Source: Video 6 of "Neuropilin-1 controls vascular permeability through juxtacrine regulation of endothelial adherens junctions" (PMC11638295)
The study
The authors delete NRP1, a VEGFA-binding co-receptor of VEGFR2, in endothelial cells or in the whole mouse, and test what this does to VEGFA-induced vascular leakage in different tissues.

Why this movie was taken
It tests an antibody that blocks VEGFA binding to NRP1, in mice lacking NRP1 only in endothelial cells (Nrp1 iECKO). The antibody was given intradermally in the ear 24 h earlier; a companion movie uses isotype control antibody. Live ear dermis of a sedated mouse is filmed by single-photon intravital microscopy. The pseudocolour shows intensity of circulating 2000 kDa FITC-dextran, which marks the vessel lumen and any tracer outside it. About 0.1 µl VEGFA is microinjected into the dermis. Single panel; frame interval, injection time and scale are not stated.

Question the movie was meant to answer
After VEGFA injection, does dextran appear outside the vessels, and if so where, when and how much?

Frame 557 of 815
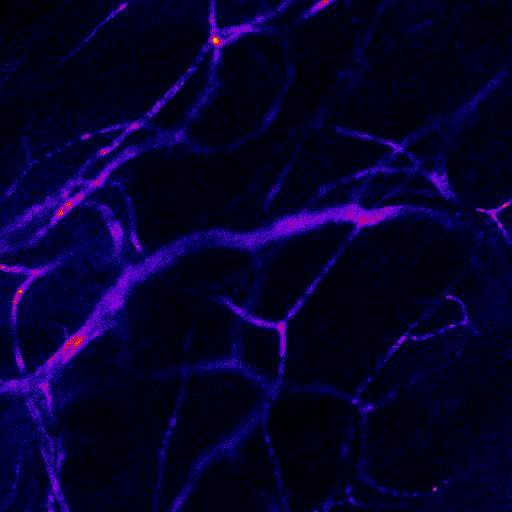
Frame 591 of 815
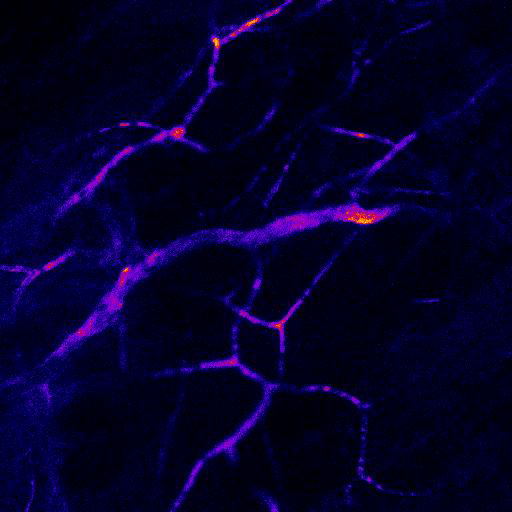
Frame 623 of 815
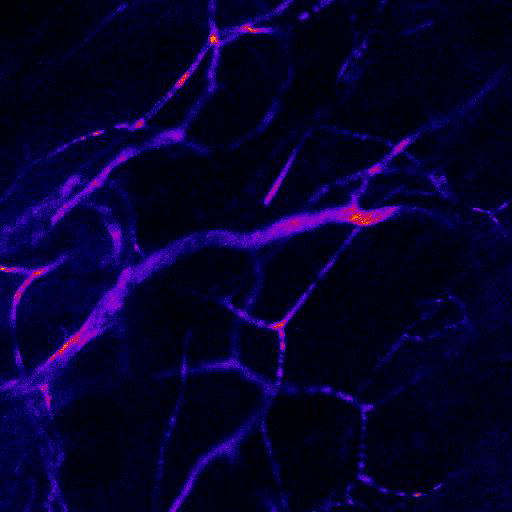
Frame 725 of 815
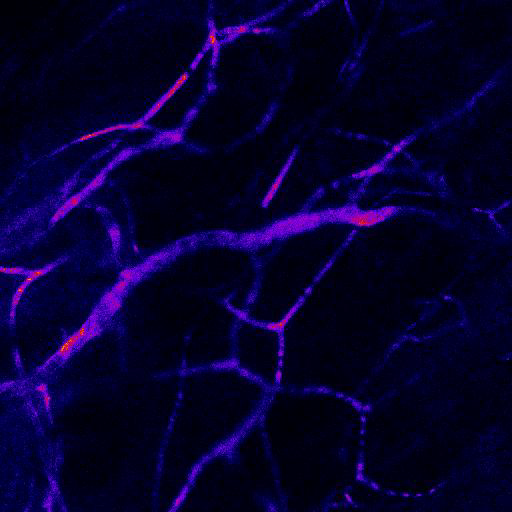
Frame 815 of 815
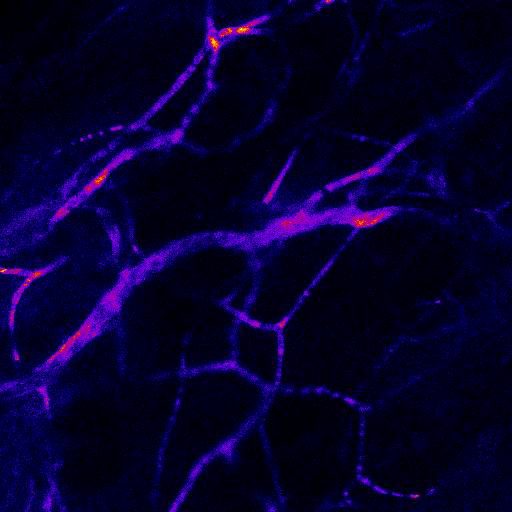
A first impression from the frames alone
The capillary ending at the late leak site looks like a continuous, bead-free rod of tracer long before the leak. Seen: it is often beaded or dim earlier (for example at 280), but in every sampled frame from 605 to 815 it is an even, bright rod, while nearby capillaries still alternate between beads and columns. The late cloud then appears at its tip. Inference: it may carry cell-free plasma or be stalled. Altered flow or a trapped cell at its outlet could precede local barrier opening. Focal depth could contribute to its brightness but explains the lack of beads less well.

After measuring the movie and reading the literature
Stalled plasma-filled capillary beside a late leak
In one film, one skin capillary suddenly fills with what looks like still plasma without red cells, ending at a dark gap next to a larger vessel, and much later that larger vessel leaks close by; whether the two are connected is untested.

Tests that would decide cause, labelled cells, a z-stack and line-scan speeds, cannot be run on these files, and the link to the leak rests on one site.

The rod itself is real. After drift correction, a kymograph along one straight capillary shows a nearly uniform column in frames 1-38, bead traffic around 275-450, nearly stationary beads at 505-580, and then, between sampled frames 593 and 595, a switch to a bright bead-free column that lasts to the end. No bead is seen in 111 of 111 decoded frames. Along-axis variation stays near 0.06, against 0.2-0.3 before. The broad vessel alongside does not brighten, though a focal disturbance at 577-593 came just before.

The best reading is a capillary stall: dextran-rich plasma without red cells, held behind something that excludes dextran. The end is sharp, the gap to the venule falls to tissue background (28-29, from 39-57 earlier), and the tip creeps only about 5 pixels over some 150 frames. What the plug is, and whether plasma still seeps, was not tested. The first reader's contrast with lively neighbours is overstated: capillary B holds fixed beads for about 150 frames and capillary C creeps throughout.

The leak begins at 769-773 on the upper wall of the broad vessel and in the gap, then spreads along that wall. Some facts favour a link. The rod is the one segment of 39 that passes the uniformity criterion, 4 pixels from the leak, although another segment 99 pixels away is nearly as uniform. Only 4 of 108 tip steps exceed 1 pixel, all at 751-771, and the largest falls at leak onset. Others weigh against it. The leak lies along the venule, not on the tip; at 5 leak sites viewed in three other movies, none shows a clear rod and one is ambiguous; capillary flow changes elsewhere in the field are about as common in earlier epochs. The rod in frames 1-38 is not a fair counterexample, since VEGFA may not yet have been injected. The order of events also allows leak or local swelling to have moved the tip, although it first moved at 751.

The paper analyses leakage, not flow, in the passages searched. Figure 2G shows this field at 0 and 200 s without the late leak, and Figure 1 shows no flow data. Its method paper, PMC6048163, already reports slowed capillary flow after VEGFA and temporarily empty vessels. This is one clear case of a familiar event, with a suggestive, untested coincidence.

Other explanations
1. Flowing cell-free plasma: about 18%. For: also bead-free; featureless plasma carries no speed signal. Against: sharp end, dark outlet, slow tip creep.
2. Focus or depth as sole cause: about 5%. For: focal disturbance at 577-593 just before onset; the capillary fades at its upper end; a dipping outlet could look dark. Against: steady broad vessel and registration after 595. The disturbance may have triggered the stall (untested).
3. Rod or plug promotes or predicts the leak: about 12%. For: adjacency and tip steps. Against: n=1, no clear repeat at 5 sites.
4. The leak, swelling or VEGFA-driven flow change moves the tip: about 30% for the late steps only. For: capillary B starts moving about 751-771 and C at 789. Against: in 69 segments activity rises >1.6x occur in 4, 0, 2, 1, 2 segments across successive epochs; 2 of 7 at 60-110 px, 0 of 2 nearer and 3 of 60 beyond rise late. The tip also began to move at 751, before visible leak.
5. Registration or display artefact: <3%.

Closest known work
Nearest: PMC6048163 (opened), same ear-dermis VEGFA and 2000 kDa dextran method. Reports dilation and lower red-cell velocity in venules and more so in capillaries, with a trend for velocity change after leakage starts, and mentions 'temporarily empty vessels' without flow. Left as new: one plasma column with a sharp end beside a venule that leaks later, and its tip step at leak onset, n=1.
PMC8962364 (opened): brain capillary stalls and leukocyte plugging; more stalls after pericyte loss without BBB leakage.
PMC8087980 (opened): muscle capillaries with stationary or no visible red-cell flow for >=10 s counted as non-flowing.
PMC4256476 (opened): leukocyte arrest in venules with leakage and reduced flow in cerebral malaria; no single-site timing.
PMC10495839, PMC9204343: search entries only, not opened.

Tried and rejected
Display step as cause of brightness: broad vessel steady. Tissue shift as cause of tip retreat: small shifts, fixed upper end. Bleaching as a stagnation test: uninformative, static neighbours do not fade either. Field-wide flow restart at leak onset: not found (a check failed on a script error and was rerun). The early rod (1-38) as a counterexample: withdrawn, because injection time is unknown, probably later, and its outlet carried dextran. Uniform-segment detector: unspecific. Frame interval unknown, so durations are in frames.

